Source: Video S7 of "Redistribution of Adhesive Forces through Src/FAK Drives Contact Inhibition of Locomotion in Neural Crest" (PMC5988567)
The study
The authors culture cranial neural crest cells from Xenopus laevis embryos on fibronectin and study contact inhibition of locomotion, in which cells stop migrating in their former direction after colliding. They test the parts played by cell-matrix adhesions, cell-cell adhesions and the kinases Src and FAK, using inhibitors, force measurements and laser ablation.

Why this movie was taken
It is the no-ablation comparison for laser experiments on cell pairs in contact. Left, control; right, cells treated with PF-573228, a FAK inhibitor (2 µM in the culture assays). Top row, membrane RFP, which outlines the cells (grey); the authors recognise the cell-cell contact by its stronger membrane signal. Bottom row, bright field of the same cells. A small grey inset sits at the top right of each side; the paper does not explain it. Confocal, 60x lens, one frame every 30 s; clock 00:00 to 04:00 (min:s). The scale bars differ in length between the two sides; their value is not stated for this movie.

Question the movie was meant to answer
Without any laser ablation, how does the length of the cell-cell contact behave over time in control and FAK-inhibited pairs?

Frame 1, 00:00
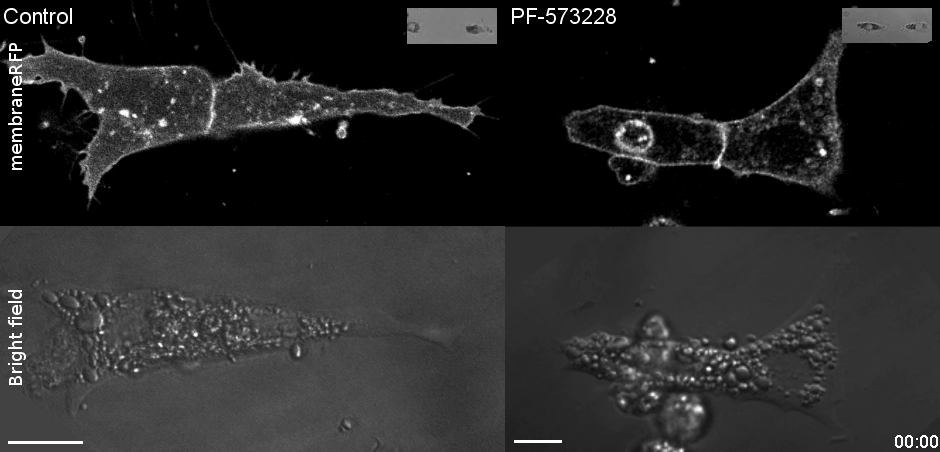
Each side holds two cranial neural crest cells that have met and adhered. Each cell grips fibronectin through integrin-based adhesions, where FAK and Src regulate turnover, while cadherins couple its actomyosin to its neighbour's. In contact inhibition of locomotion, protrusions collapse at the contact, new ones form away from it and the cells part (PMC4761371); in free neural crest groups, focal adhesions and traction concentrate at the free edges (PMC4552721). Tension across the junction should therefore reflect the balance between traction on the matrix and cell-cell adhesion. Inhibiting FAK tests whether matrix-adhesion remodelling contributes to that balance; without ablation, contact length shows what the junction does on its own.

Both pairs start with an intact junction, where two apposed membranes make the membrane-RFP signal stronger than along most of the free edge. The control cells already look polarised apart: one spreads into pointed protrusions at its far end, the other tapers to a small spread tip. The tapered cell nevertheless keeps a spiky ruffle on its flank right beside the contact, so protrusion there is not yet suppressed. In PF-573228, one cell fans out away from the junction while its partner stays blunt and smooth-edged, with rounded bodies overlapping it. Bright field shows both pairs packed with granules, probably yolk platelets. One frame cannot show tension, and the differing scale bars mean each contact is best compared with its own starting length.

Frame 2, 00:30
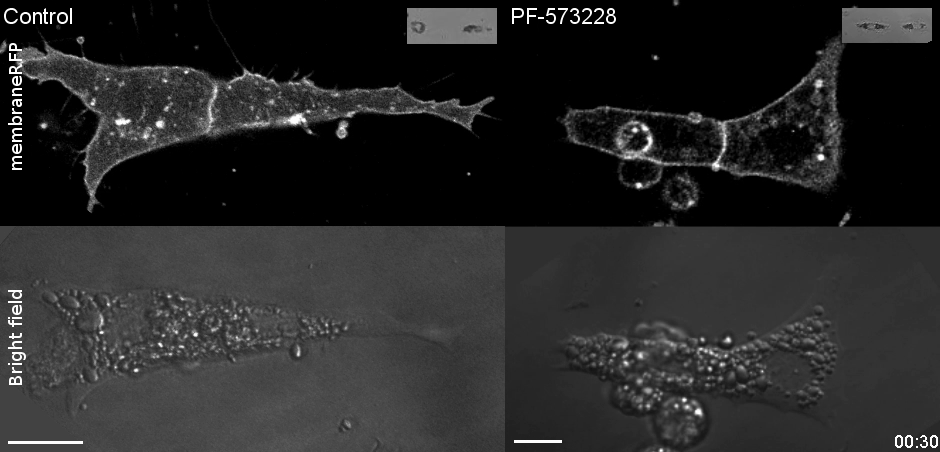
Protrusion beside the control junction begins to collapse. The tapered cell's spiky ruffle next to the contact shrinks to a low peak tethered to a long thin fibre, as expected if contact locally suppresses Rac-driven protrusion, although nothing here reports Rac. The same cell's outer tip meanwhile pushes out and forks into several fine points, probably through local actin polymerisation. Loss near the partner with gain far from it fits repolarisation. The control bright-field image is an exact repeat of the previous one, so it says nothing about this interval.

Both junctions hold. Each membrane-RFP contact still spans the full width of the pair close to its starting length, with no gap, so adhesion is keeping up with whatever pull the cells exert. An unchanged length means forces are roughly balanced, not that tension is low.

In PF-573228, the fan-shaped cell keeps its broad outer edge. The faster change is in the rounded bodies around its partner: one enters the confocal plane, and a bulge on the opposite flank flattens into a broad cap. This speed suggests pressure-driven blebbing, which expands over about 10–30 s in other cells (PMC4632591), perhaps from a poorly attached cell lying over the pair, so it cannot be assigned to FAK inhibition.

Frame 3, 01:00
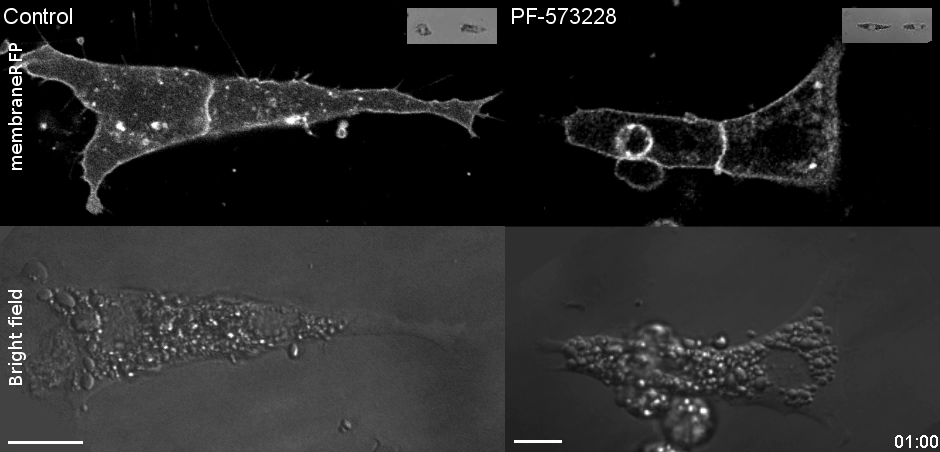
The tapered control cell finishes flattening the flank beside its junction: where a ruffle stood at the start, the edge is now nearly smooth with only thin filopodia and the long fibre left. Local suppression of protrusion by the contact is a likely cause. Its forked far tip reaches farther out, and its partner's lower arm also advances, its thin tip swelling into a rounded knob. That arm is therefore probably starting to spread on fibronectin. Bright field reveals smooth oval areas that are probably nuclei, though a focus shift could contribute.

Both junctions stay sealed. Each membrane-RFP contact joins the two free edges within about a tenth of its starting length, if anything slightly longer, so neither pair is peeling apart. With FAK inhibited, the contact stays gently bowed toward the fan-shaped cell, perhaps reflecting unequal pressure or cortical tension between the partners.

The fan-shaped cell in PF-573228 holds its broad edge. Beside its partner, one rounded body leaves the confocal plane and another widens with a smooth outline. The widening would fit blebbing, but their owner remains uncertain.

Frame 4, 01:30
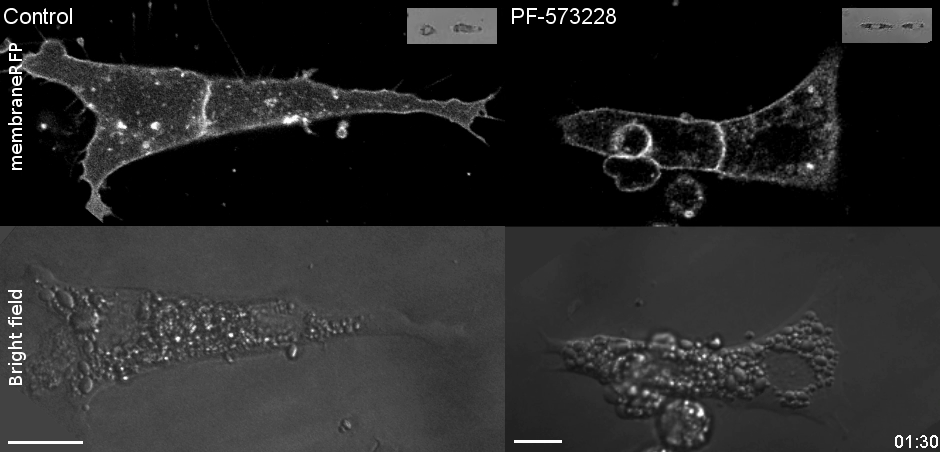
Both junctions remain sealed at 1.5 minutes, and neither is narrowing. The control contact is perhaps up to a tenth longer than at the start and the FAK-inhibited one roughly a tenth longer, small gains that could reflect adhesion spreading along the interface. With FAK inhibited, the contact still bows toward the fan-shaped cell, and the small bright knob that blurred one end has faded, perhaps a membrane fold flattening or leaving focus.

In control, the branched cell's lower arm keeps advancing as its knob becomes a spread tip bearing fine points. Its upper arm swells into a smooth, rounded bulge, probably a bleb, so this control cell uses both spiky and smooth protrusions away from the contact. Its partner's far tip lengthens its forks, and a small tuft appears on that cell's flank, where filopodia already stood; protrusion is biased outward but not confined to the tip.

In PF-573228, the fan holds while its partner's far end becomes more pointed. The flank bulge swells into two lobes, consistent with blebbing, and a nearby granule-filled body enters the confocal plane; neither can be assigned to FAK inhibition.

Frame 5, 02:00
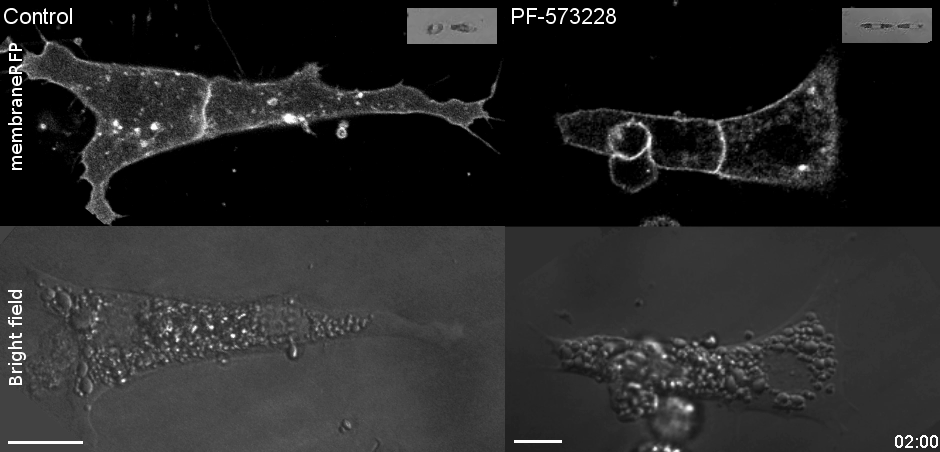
The FAK-inhibited junction has grown. Its membrane-RFP contact is now about a fifth longer than at the start, and the cells on either side have widened with it, so the pair is broadening its interface rather than peeling. The bow toward the fan-shaped cell has deepened. Adhesion spreading or rising pressure in the partner could produce this, though a slow focus change through a sloping junction might add to it. The control contact also stays sealed, near or slightly above its starting length, so two minutes of edge remodelling have not opened it.

The tapered control cell becomes more protrusive. The tuft on its flank grows into a pointed protrusion, a second bump rises farther along, and the outer tip broadens with long fine points, probably through local actin polymerisation. The flank beside the junction stays smooth. Its partner's lower arm stays spread.

With PF-573228, the fan-shaped cell's granules barely change. Beside its partner, the two-lobed bulge becomes a single rounded pouch. Bright field shows granules packed inside it, whereas new blebs are usually organelle-poor, so it may be an older, refilled bleb or part of an overlying cell. The nearby granular body leaves the confocal plane, probably because it is loosely attached.

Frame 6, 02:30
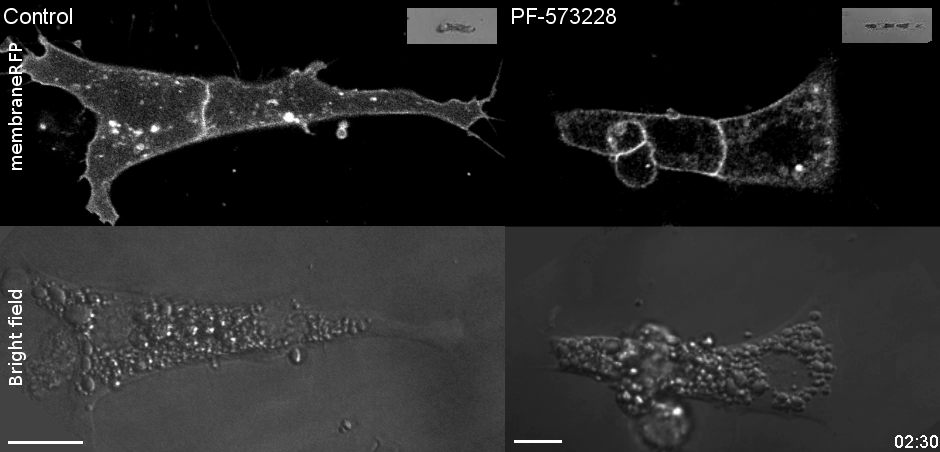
Both junctions remain sealed at 2.5 minutes. In each pair the membrane-RFP contact runs unbroken between the free edges. The control contact has not changed measurably over this interval. The FAK-inhibited one has lengthened a little more, to roughly a quarter above its start, and keeps its bow, so its broadening is sustained rather than a one-frame change.

Some control protrusions are now being trimmed. The tapered cell's second flank bump has largely sunk back and lost its point, while the established tuft and the forked far tip persist. Probably only protrusions that gain enough matrix adhesion last. The partner keeps both outer arms, and its upper arm, smoothly swollen a minute earlier, now ends in points.

In PF-573228, the fan stays spread while its partner's pointed end becomes blunt again, so that earlier sharpening was not lasting polarisation. The fastest change is again in the rounded bodies: the ring shrinks and its border with the pouch flattens as the pouch rounds up. This suggests shifting pressure between two closely apposed membrane compartments, although vertical movement through the confocal plane could contribute.

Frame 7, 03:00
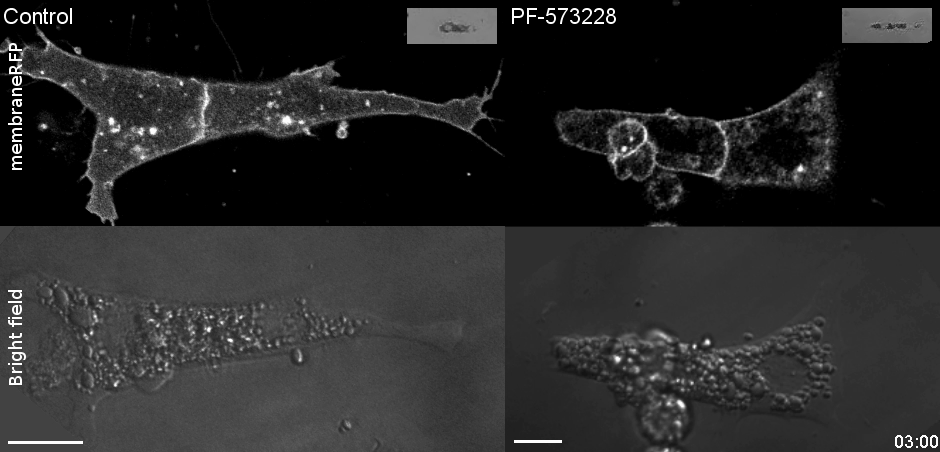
Both junctions remain sealed at three minutes. The control contact is near or slightly above its starting length. The FAK-inhibited contact is now roughly 30% longer than at the start and more deeply bowed, so that junction keeps remodelling while neighbouring membranes reshape. The fan-shaped cell keeps its overall spread, but the membrane-RFP along its outer edge and corner is dimming, which may mean thinning, partial withdrawal or a focus shift.

In control, the tapered cell's established flank tuft broadens into a blunt, fine-pointed protrusion while its forked far tip persists. This supports selective stabilisation of some protrusions, probably through adhesion to fibronectin. On its opposite flank, a low smooth bulge rises where the edge had been straight, probably a bleb. Another smooth bulge, low on the branched cell's flank, shows in bright field but has no clear membrane-RFP outline, so it may lie outside the confocal plane.

With PF-573228, the pouch beside the partner is cleft into lobes, probably as its cortex contracts unevenly. A rounded granular body again comes into the confocal plane beyond the pair's edge, where membrane-RFP outlines it. This favours a loosely attached, blebbing cell or fragment over an effect of FAK inhibition on the pair, although its connection to the pouch is unresolved.

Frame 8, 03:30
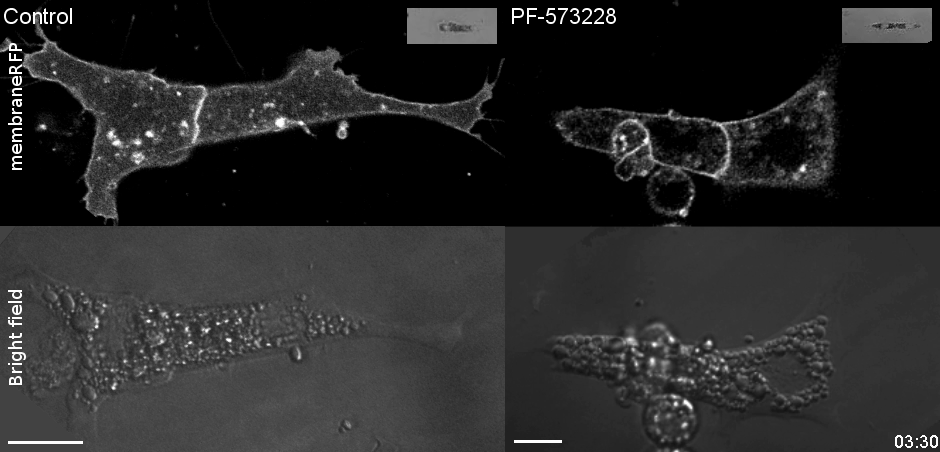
Both junctions remain sealed at 3.5 minutes, but the control contact has tilted. Its membrane-RFP line has swung at one end toward the branched cell without shortening, so the junction can be repositioned without opening, probably because pull or pressure is uneven along it.

The tapered control cell makes its largest protrusion yet: the flank tuft spreads into a broad, ragged-edged sheet resembling a lamellipodium, probably driven by branched actin. The smooth bulge on its opposite flank mostly sinks back within 30 s, which fits a short-lived bleb. Beside the shifted junction end, the branched cell gains a smooth lobe, now outlined by membrane-RFP, with a fine line inside that may mark its former edge. It is probably the bulge seen earlier in bright field, now in the confocal plane, and shows that surface activity near the contact is not fully suppressed.

With PF-573228, the contact holds the longer, more bowed form it had reached by three minutes, so its growth has levelled off. The partner's far end sharpens again, and the pouch shrinks while the granular body gains a complete round outline, supporting a separate rounded cell or fragment.

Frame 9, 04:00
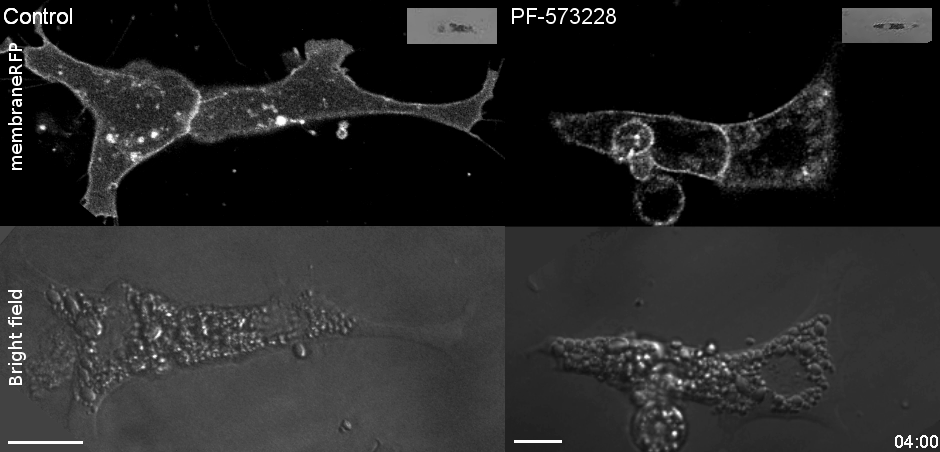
In the final interval, the control cells bulge on both sides of their junction, and the contact is pinched into a narrower waist and tilts further. Its bright membrane-RFP line is about a quarter shorter than at 3.5 minutes, which puts it roughly a tenth below its starting length, yet it is unbroken; one frame, possibly with a focus change, cannot establish lasting shortening. The branched cell's earlier lobe has gone and that flank is taut, so it was transient. New smooth swellings rise on its opposite flank and on the tapered cell near the junction, with fine lines inside them perhaps marking former edges. This suggests pressure-driven blebbing, probably after local cortical weakening or contraction, and blebbing is therefore not peculiar to FAK inhibition. The tapered cell's flank sheet extends slightly farther.

With PF-573228, the contact stays bowed and still about a quarter to a third longer than at the start, with no further growth. The fan keeps its overall shape as its outer edge dims further. The rounded body shifts along the partner, supporting loose attachment. Neither pair separates within four minutes: the control junction changes abruptly at the end, the FAK-inhibited one more gradually before it.

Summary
Two neural crest cells stay joined only while their junction withstands the pull that each exerts through its adhesions to fibronectin. At 00:00 both pairs hold an intact membrane-RFP contact, and neither separates by 04:00.

The control cells are polarised away from each other. The tapered cell loses a spiky ruffle beside the contact by 01:00 while its outer tip forks, and from 01:30 its flank grows a tuft that becomes a broad, ragged sheet by 04:00. The partner's lower arm advances and spreads. Smooth, transient bulges, probably blebs, appear on the control cells from 01:30. Their contact changes little until it tilts at 03:30; by 04:00 it is shorter, between two such swellings.

In PF-573228, the contact lengthens gradually, mostly by 02:00, levels off by about 03:00, and becomes more bowed. The fan-shaped cell stays spread, though its outer edge dims. Rounded bodies beside the partner reshape rapidly, and at least one is probably a separate cell or fragment.

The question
The movie answers this partly. The control contact stays at or up to about a tenth above its starting length until 03:30, then drops by about a quarter in one interval, ending roughly a tenth below its start. The FAK-inhibited contact lengthens by a quarter to a third, and the cells beside it widen to match. Neither contact breaks. In the study's companion movies of FAK-inhibited pairs, the contact looks shorter after ablation, at the contact or at matrix adhesions beside it, the opposite of the drift here. However, spontaneous change is not zero: the late control shortening is as large as an effect one might look for. With one pair per condition, no stated scale and possible focus shifts, the opposite trends cannot be attributed to FAK inhibition, and length without ablation does not measure tension.

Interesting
1. The control contact shortens as both cells swell beside it, at 03:30 to 04:00. Cortical contraction could narrow the junction and drive blebbing. I am fairly sure of the coincidence, but not of its cause or persistence. Z-stacks with myosin and F-actin reporters, with and without blebbistatin, would test it.

2. The FAK-inhibited contact lengthens and bows toward the fan-shaped cell. Adhesion could be spreading along the interface, with unequal pressure or cortical tension curving it. I am fairly sure of the change and unsure of the mechanism; the fan's dimming edge leaves focus drift possible. Volumetric imaging of cadherin, with vehicle and washout controls in many pairs, would separate junction growth from drift.

3. The tapered control cell loses its ruffle beside the contact by 01:00 and builds its largest protrusion farther along the same flank, while another bump largely vanishes by 02:30. Contact could suppress protrusion nearby, with new matrix adhesions selecting which others persist. The sequence is clear, but suppression and selection are guesses. Paxillin and Rac reporters, followed for longer, would test them.

